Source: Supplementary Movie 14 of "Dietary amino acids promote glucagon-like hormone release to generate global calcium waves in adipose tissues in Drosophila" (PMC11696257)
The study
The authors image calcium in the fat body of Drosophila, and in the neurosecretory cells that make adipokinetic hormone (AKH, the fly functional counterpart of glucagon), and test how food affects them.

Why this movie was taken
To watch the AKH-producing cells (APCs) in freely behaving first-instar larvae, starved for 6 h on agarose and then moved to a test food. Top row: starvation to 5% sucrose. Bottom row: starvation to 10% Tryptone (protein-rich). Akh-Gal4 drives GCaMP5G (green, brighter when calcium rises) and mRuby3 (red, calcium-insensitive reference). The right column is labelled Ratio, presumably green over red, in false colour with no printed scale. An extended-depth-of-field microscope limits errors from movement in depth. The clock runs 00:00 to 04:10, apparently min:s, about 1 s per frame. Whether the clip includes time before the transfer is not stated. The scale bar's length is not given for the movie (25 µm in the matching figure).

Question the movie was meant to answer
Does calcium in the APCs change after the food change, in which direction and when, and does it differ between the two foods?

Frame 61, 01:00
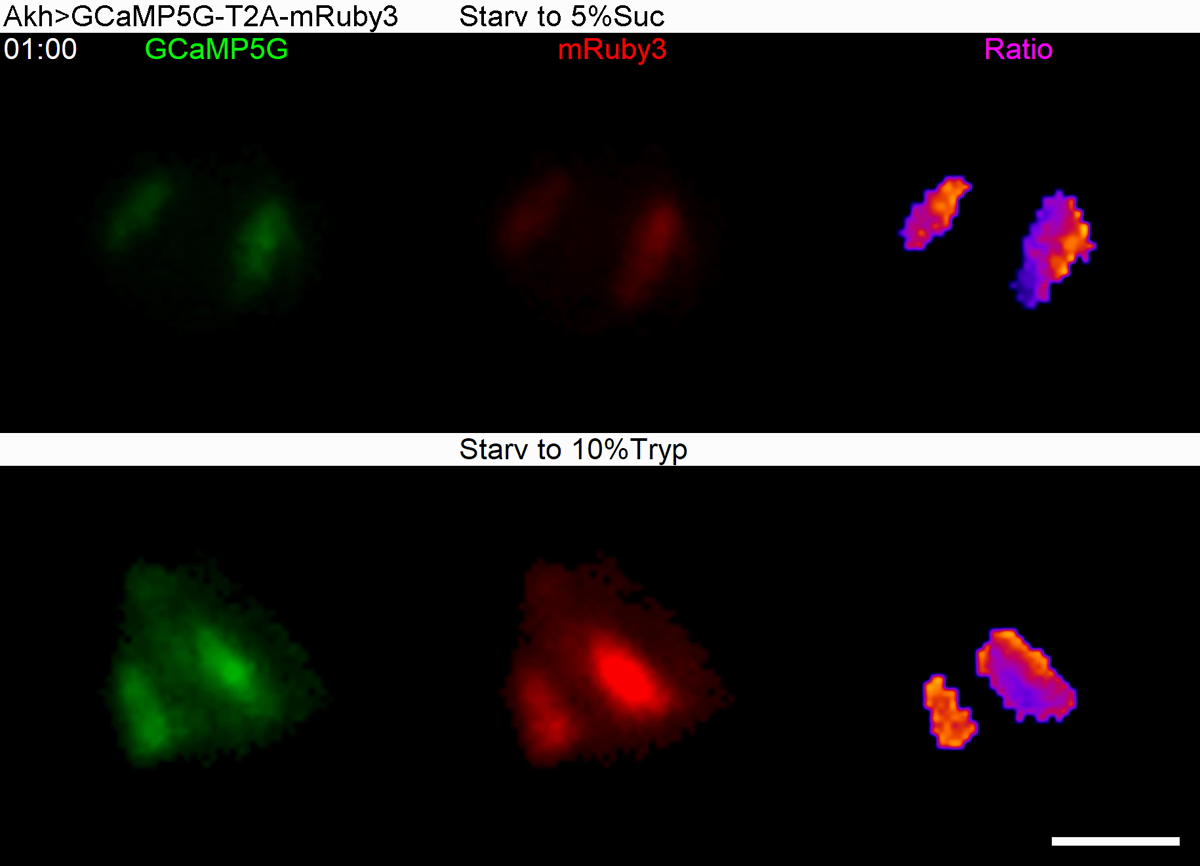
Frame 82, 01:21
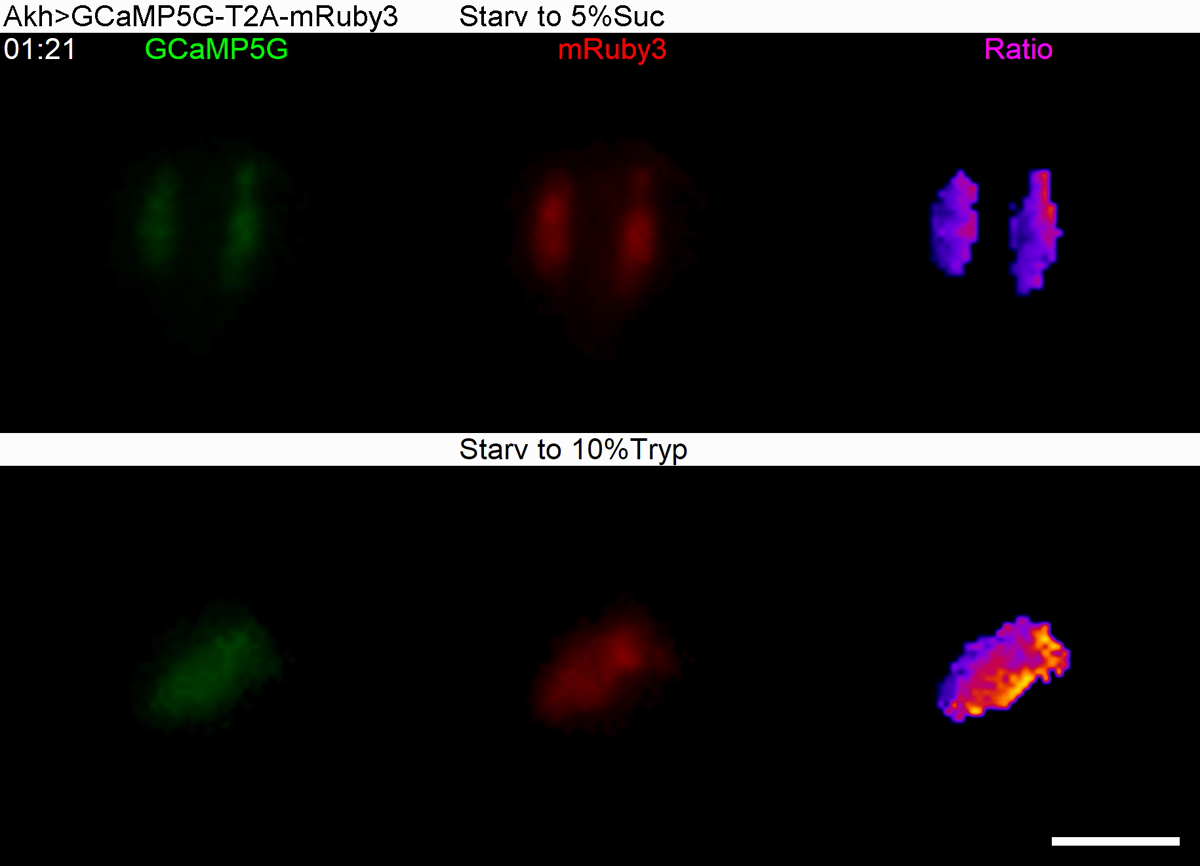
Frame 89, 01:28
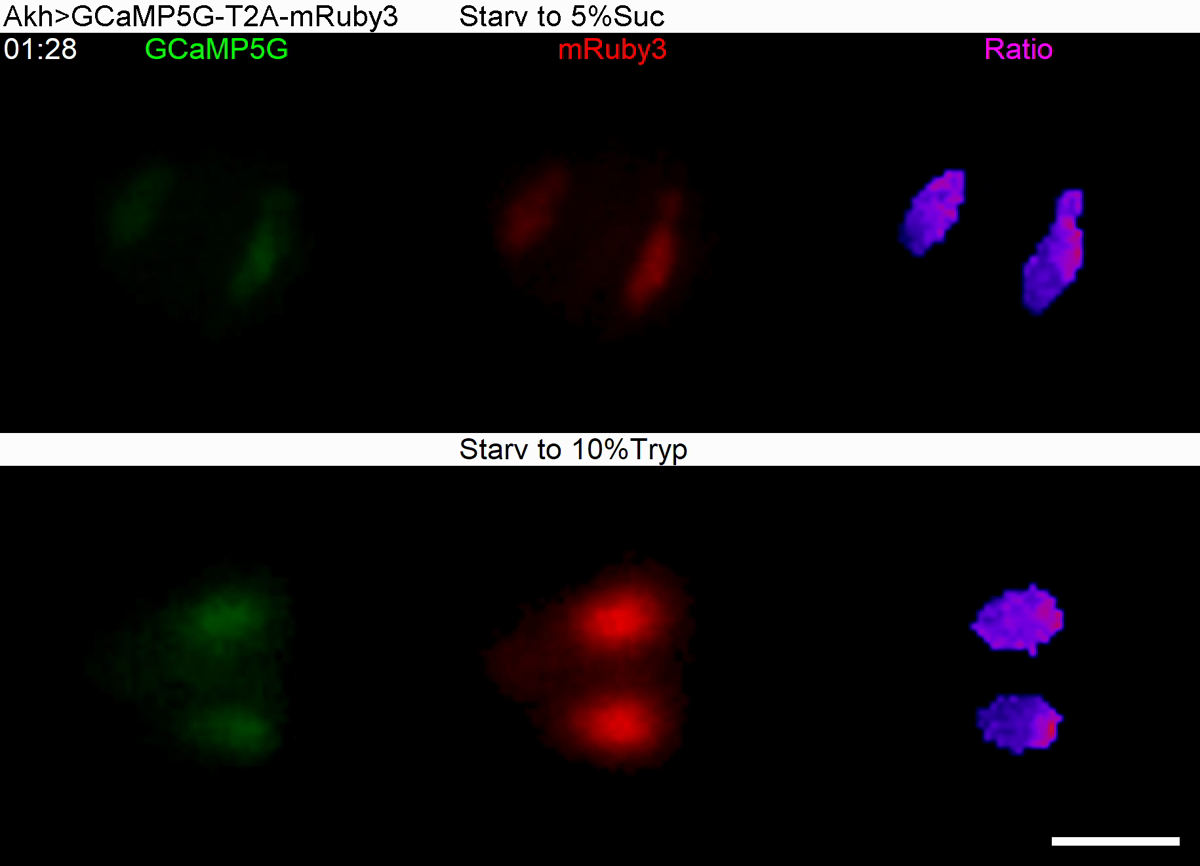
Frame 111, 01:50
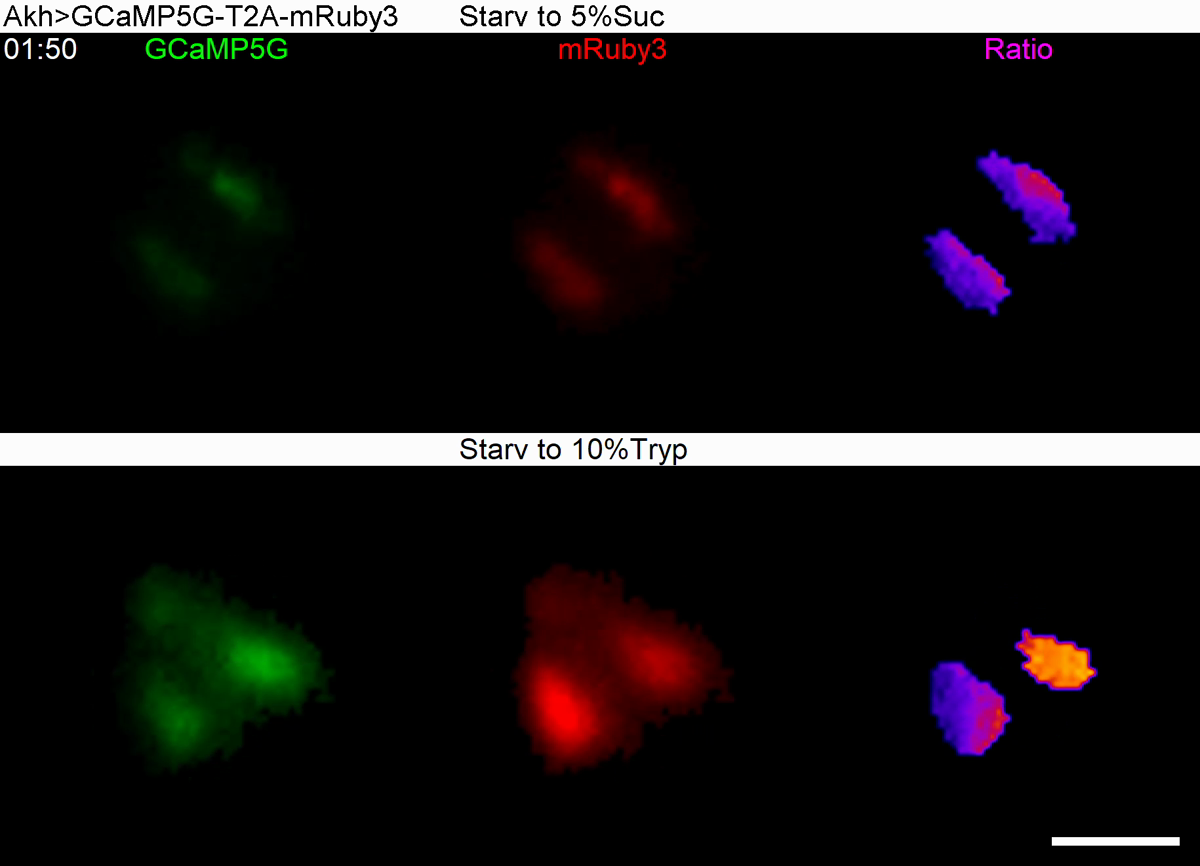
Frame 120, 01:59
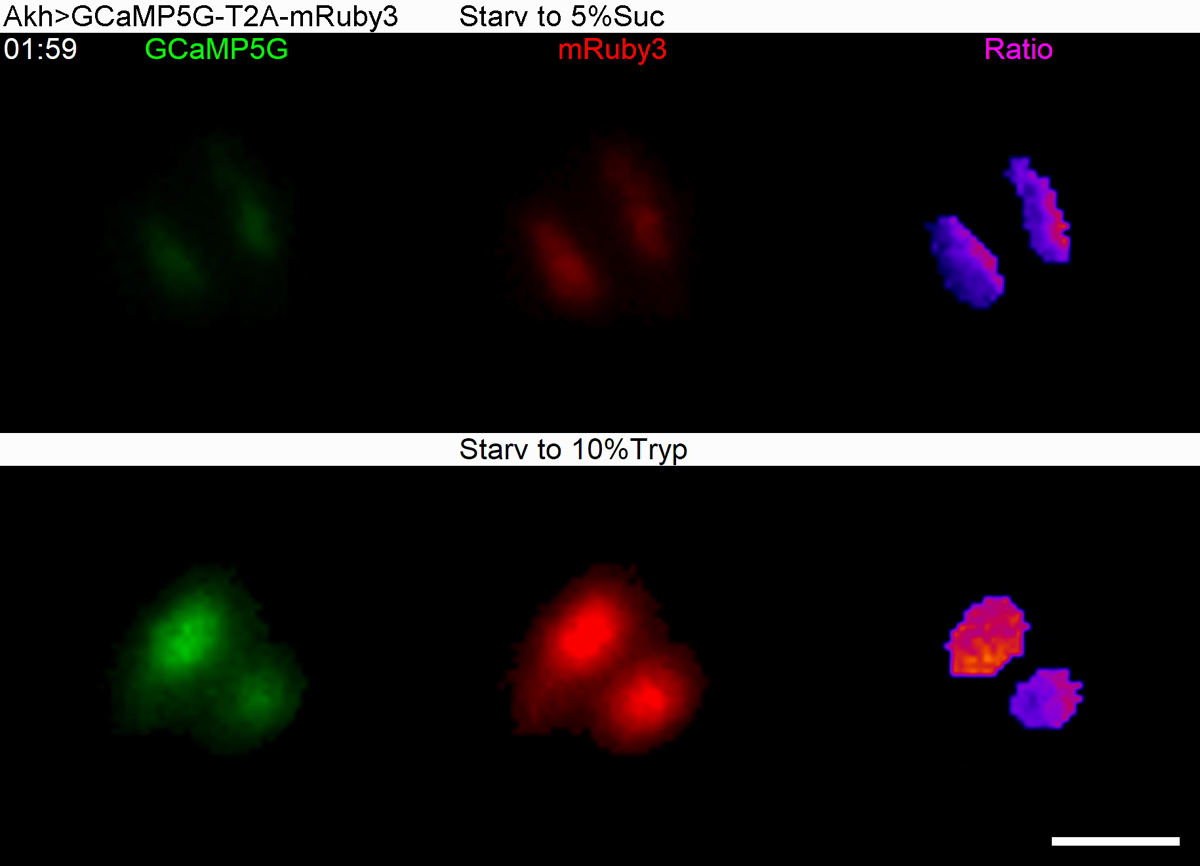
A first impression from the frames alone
Tryptone raises AKH-cell calcium persistently instead of ending the fasting signal. Seen: after about 50-54 s the ratio stays raised on average to the end, and at similar mRuby3 brightness GCaMP5G is stronger than early on; the final rise from 244 s is the longest. Refeeding might be expected to quiet a hunger hormone cell, and sucrose is followed by quieting here. Established elsewhere: protein stimulates mammalian glucagon secretion. Inference: protein without sugar may call for AKH to offset insulin action or fuel amino-acid use. Alternatives are sensory arousal, osmotic or salt content of 10% tryptone, or continued fasting if the larva did not eat. Light from fluorescent food in the nearby foregut could add to the green channel, though lobe-shaped GCaMP5G argues against it being the whole cause.

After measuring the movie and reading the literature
Protein food excites the fly's glucagon-like hormone cells
In the one starved larva filmed after moving to protein-rich food, calcium in the glucagon-like hormone cells roughly doubles and stays up on average for over three minutes; the source paper already reports this (9 of 10 larvae above baseline, read from its plot).

What this movie cannot show comes first. It holds one larva per food, does not state when food was changed, and includes no osmotic control, no tryptone-fed larva without GCaMP and no proof of eating. The calcium rise is seen; its cause is not tested here.

AKH cells are usually thought of as hunger cells, active in fasting and quieted by sugar. The sucrose larva fits: its ratio falls from 0.72 to 0.19 with a stable red reference. The tryptone larva does the opposite, from 0.33 over the first 50 frames to 0.63 afterwards. All five early ten-frame blocks lie below all twenty later ones, and none of 4000 autocorrelated surrogates matched the step. At the same mRuby3 brightness, green is 1.7 to 2.0 times stronger later in four of four bins, and removing clipped frames changes nothing. Green scales with red without a growing offset, which argues against glowing food, though the clipped background limits that test.

Some measurements temper the claim. Sixty-two of 201 later frames do not exceed the early maximum, and four are at or below the early mean. The last rise is the highest, but whether it is the longest depends on the threshold. An abrupt change in brightness and shape at frames 50-51, absent from sucrose, means the onset time should not be trusted.

The source paper answers the wider question. Figure 7G shows nine of ten tryptone larvae above zero, one below, against ten of ten sucrose larvae below zero. Agarose-to-agarose transfer produces no rise. Isolated brains respond to threonine but not leucine, three brains each, and methionine feeding lowers stored AKH. That makes amino-acid excitation the best explanation, at about 80%, with osmolarity the main open rival. The movie's 1.9-fold change exceeds every plotted larva, so it is a strong example or display processing enlarges it.

The reader's purpose, that protein lacking sugar calls for AKH to offset insulin, is untested. The downstream fat response also occurs with sugar present and needs AkhR. The authors suggest disposal of excess amino acids and draw the glucagon comparison themselves.

The nearest paper is the source itself, and its preprint says the same. Nothing is left as new except timing: the text says about 10 min, while Figure 7D by eye and this larva look faster. That is a caution, not a discovery.

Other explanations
Main-cause probabilities.
1. Osmotic or salt effect of 10% tryptone: about 8%. No matched control found. Against: threonine and leucine differ at 5 mM in isolated brains, methionine and leucine at 40 mM in food; these do not test 10% tryptone itself.
2. Taste or sensory arousal: about 5% as main cause, about 15% as a contributor to onset. For: sharp step near 50 s. Against as sole cause: isolated brains respond. Transfer time in the clip is unstated.
3. Handling or continued fasting: about 2%. Against: Fig 7B mock transfer, Fig 7G starved larvae near zero.
4. Green food glow: about 3%. Additive light should raise the intercept; slope rises instead, and lobes and halo scale together. Clipped display background weakens this test, and no non-GCaMP control was found.
5. Display scaling, focus, red dimming or clipping: about 2%. Matched red, unclipped frames and regression keep the effect. A cut at 50-51 would change timing, not direction.

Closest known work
Nearest: PMC11696257 (opened, the source): same result and same movie, plus ten larvae per diet, mock control and amino-acid tests. Left as new: nothing beyond the uncertain onset time in one larva.
PMC11213180 (opened, its preprint): same statement on 10% tryptone and APC calcium.
PMC9684077 (opened): sugar-triggered gut NPF restrains AKH cells and shapes protein appetite in adult females; same cells, no protein-evoked APC calcium rise in the passages read.
PMC8733639 (opened, passages): AKH secretion review; passages found give amino-acid control of DILP2, not of AKH.
PMC8494406, PMC13310714, PMC13262736 (abstracts only): amino acids and mammalian glucagon or alpha cells.

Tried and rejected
Red dimming or brightness bias: rejected, matched bins and regression. Red clipping: rejected, unclipped frames. Additive green glow: not favoured, slope/intercept and halo. Slow random drift: not favoured, AR(1) surrogates, and sucrose detected in the opposite direction by the same test. Bleaching: stable red in sucrose. Repeated frames: none. 'Final rise longest': threshold dependent. Cut at 50-51: undecided. Movie 13: three crude metrics, two up for tryptone, one flat, so little weight.

